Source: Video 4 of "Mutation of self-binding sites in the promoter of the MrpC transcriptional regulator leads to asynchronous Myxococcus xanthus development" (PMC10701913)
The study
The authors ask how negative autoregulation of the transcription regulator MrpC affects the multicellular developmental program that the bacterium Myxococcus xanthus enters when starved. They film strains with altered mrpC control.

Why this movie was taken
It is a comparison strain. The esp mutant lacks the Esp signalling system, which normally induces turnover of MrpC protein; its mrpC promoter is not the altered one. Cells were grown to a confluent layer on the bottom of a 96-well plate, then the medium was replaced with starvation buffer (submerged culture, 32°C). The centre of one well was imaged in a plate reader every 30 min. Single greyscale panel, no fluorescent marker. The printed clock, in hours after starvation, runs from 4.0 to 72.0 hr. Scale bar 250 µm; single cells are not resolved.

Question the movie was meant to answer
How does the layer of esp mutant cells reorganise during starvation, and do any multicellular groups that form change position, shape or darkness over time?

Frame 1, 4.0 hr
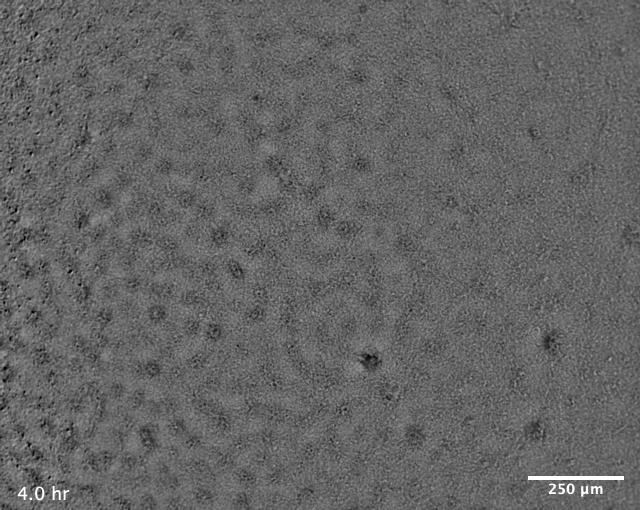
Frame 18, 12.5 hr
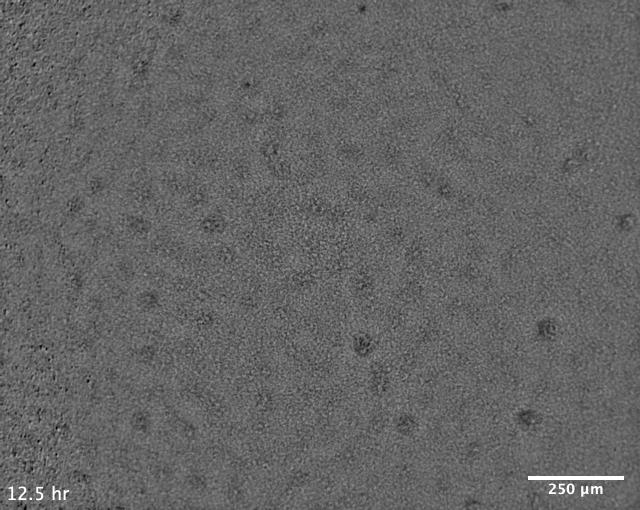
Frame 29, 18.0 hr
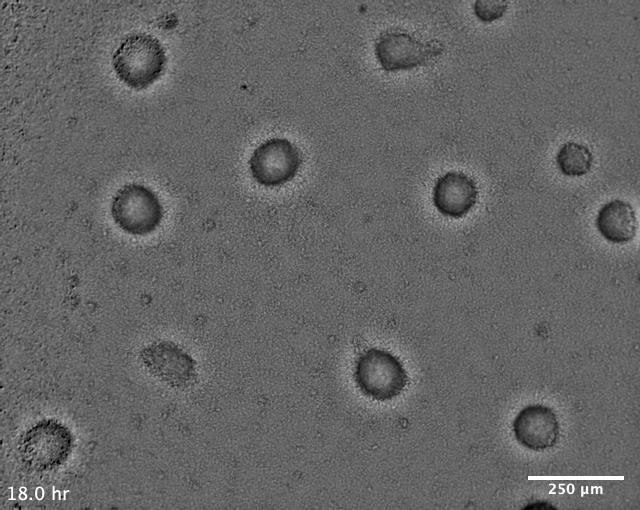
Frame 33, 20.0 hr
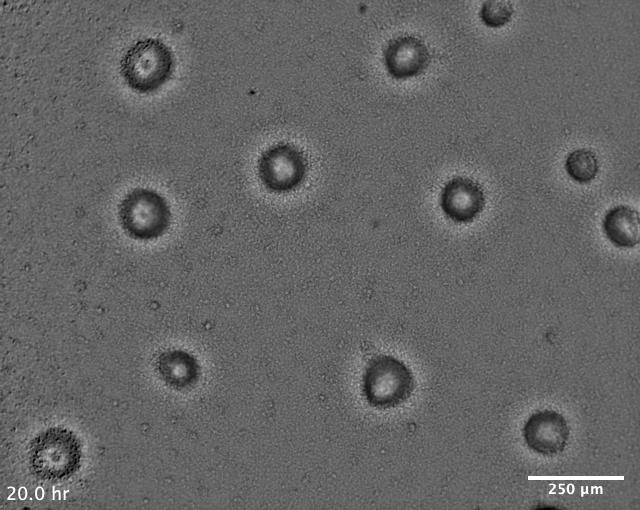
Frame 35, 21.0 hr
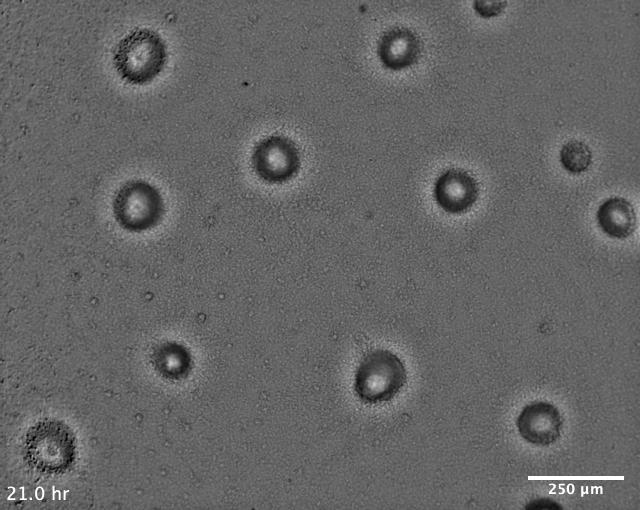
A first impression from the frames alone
Failed early patches collapse into tiny ring-like remnants that stay in place to the end. Seen: three round patches present at 4-5.5 hr and dark again at 13.5 hr fall, after removing the shared field shift, on the compact spots of 15.5 hr and the small ring-like features (about 20 µm, estimated by eye) of 17.5-18 hr. Two remain distinct at 72 hr; the third becomes faint. The notes used such features as passive landmarks, but some appear to be what is left of aborted aggregates. Known: dispersing aggregates in M. xanthus lose cells to growing neighbours. Inference: each losing patch keeps a small immobile core (matrix, lysed material, early spores or trapped cells), which could also explain why patches revive at the same places after fading. Without Esp, some cells may commit early and be left behind.

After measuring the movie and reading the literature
Old cell clumps end as fixed tiny dots
About half of the strongest small dark clumps in the starving bacterial layer (33 of 80 over four strains, or 33 of 53 if those covered by mounds or their edges and those at unreadable places are left out) end as tiny dots at exactly the same place, and in the three strains filmed from hour zero the clumps are already there at the start, so starvation did not create them and loss of Esp is not needed.

What the residues are made of, and what causes them, cannot be tested here: no stain, no cell-free well, and no esp frames before 4 h.

When Myxococcus xanthus is starved under liquid, a flat cell layer gathers into mounds. The first reader noticed that in the esp mutant small dark patches seem to end as tiny rings that stay put. The positions bear this out. After registration on a fixed speck, 18 of 26 compact features at 18-20 h lie on the darkest tenth of the 4-6.5 h layer, where 13% is expected. Sliding the whole set destroys the match except within 2-3 pixels of zero. At measured sites the feature narrows from roughly 25-40 µm to a ring about 16 µm across. It is not universal: of the 20 darkest patches, 8 leave a residue, 7 end under a mound and 5 leave nothing. At 64-72 h only 9 of 23 features still match.

The explanation offered needs correcting. Three movies of strains with intact Esp show the same match, 37/46, 17/20 and 9/15 with 10% expected, so loss of Esp is not needed. In those movies the patches are present at 0.0 h and the first frames alone predict the residues, many hours before aggregation (onset 19-28 h). In origin they are therefore not aggregates that starvation began. They are most simply clumps of the growth-phase layer; for esp this is inferred.

One part of the story weakened on checking. The patches fade and darken again as aggregation starts, but the contrast of the whole layer does the same, and 54 of 63 esp patches without residue also return. Local refilling is suggested only at two hand-picked sites, D and G. Loss of cells is itself an inference from darkness.

A residue could be matrix, trapped or dead cells, early spores, or a particle there all along: the ring is barely recognisable before 15 h, but a covering layer could hide it. Shared plate marks and camera dust are unlikely. In the two swarming strains the match is lost by the end (1/29, 2/18), for reasons not separated.

The paper pictures the dots in Fig. 1C without comment and says only that initial aggregates often dissolve or coalesce. The nearest paper opened, PMC10654071, describes dispersal of small aggregates on agar. The earlier film paper from this laboratory could not be read. Staining these sites before the buffer change and after mound formation, beside a cell-free well, would decide.

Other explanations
1. Passive seed: a particle, local plate defect or tight cell knot is there from the start, gathers cells and is uncovered when the layer thins. For: fixed position; bright centre sometimes seen early at A and B. Against: the late sharp structure is only weakly recognisable at 4-6.5 h (matched correlation 0.43, mismatched 0.35, random 0.26), clear at 18-20 h (0.79 against 0.58); but an overlying layer could hide it, and mismatched sites score high as well, so the test is weak. Not excluded, about 25%.

2. Failed developmental aggregates that leave a core made after starvation (first reader). Against: patches at 0 h in 3 of 3 movies; the return at 13-15 h is mostly layer-wide. Possible at D and G. About 5% as a general account.

3. Moulding marks or camera dust shared by wells. Against: features follow the speck; patch maps of different wells do not coincide (maximum r 0.08-0.15). A camera-fixed top-edge spot and a circular mark in two wells exist but are separate. About 2%.

4. Chance overlap in a dense lattice. Excluded by random-position and rigid-shift controls in 4 of 4 movies.

5. Focus or contrast change alone. It explains most of the fading and return, but not why residues sit on strong patches.

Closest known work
Nearest opened: PMC10654071 (passages): some initial aggregates disperse, smaller ones more often, as cells walk away to neighbours. Same: small groups lose to larger ones. Differs: starvation agar and developmental aggregates; the passages found report no fixed residue and no pre-starvation clump. What is left as new is only the positional link between clumps present at hour zero and residues after mound formation, in 4 wells.
PMC11496945 (opened, passages): low-density early structures, some dispersing; no anchored residue in passages read.
PMC3530553 (opened, passages): extracellular DNA with polysaccharide strengthens biofilms including submerged fruiting bodies; a candidate material only.
PMC13484084 (opened, abstract-length text only): no matching words.
PMC12368150 (not opened; abstract): streams and aggregation on agar.
Papers the source cites for dissolving aggregates (Glaser and Higgs 2019; Xie 2011; Zhang 2011; Bahar 2014; Curtis 2007) were not found by search and not read; Glaser and Higgs uses the same assay and may already describe this.

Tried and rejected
Site-specific revival at aggregation onset: 17/17, 37/37, 14/15 and 8/9 residue sites return, but whole-layer contrast does the same, as do 54/63, 64/82, 67/79 and 44/79 patches without residue, and 57-70% of random points; I dropped it as a general claim.
Strong patches mostly lose to mounds elsewhere: not supported; of the 20 darkest per movie 7, 6, 4 and 6 lie under a mound (23/80, mound area 10-18%), so they are under mounds about twice as often as area predicts; untested for significance.
Mound centres on patches: mean darkness percentile 0.77, 0.52, 0.64, 0.46 for 9, 8, 6 and 13 mounds; no consistent rule.
Ring already inside the early patch: weak, undecided.
Shared plate marks: none found.
End-of-movie match fails in the two swarming strains (1/29, 2/18); swarms, new surface texture and registration shifts up to about 13 px could each contribute, so I do not claim that swarms removed the residues.

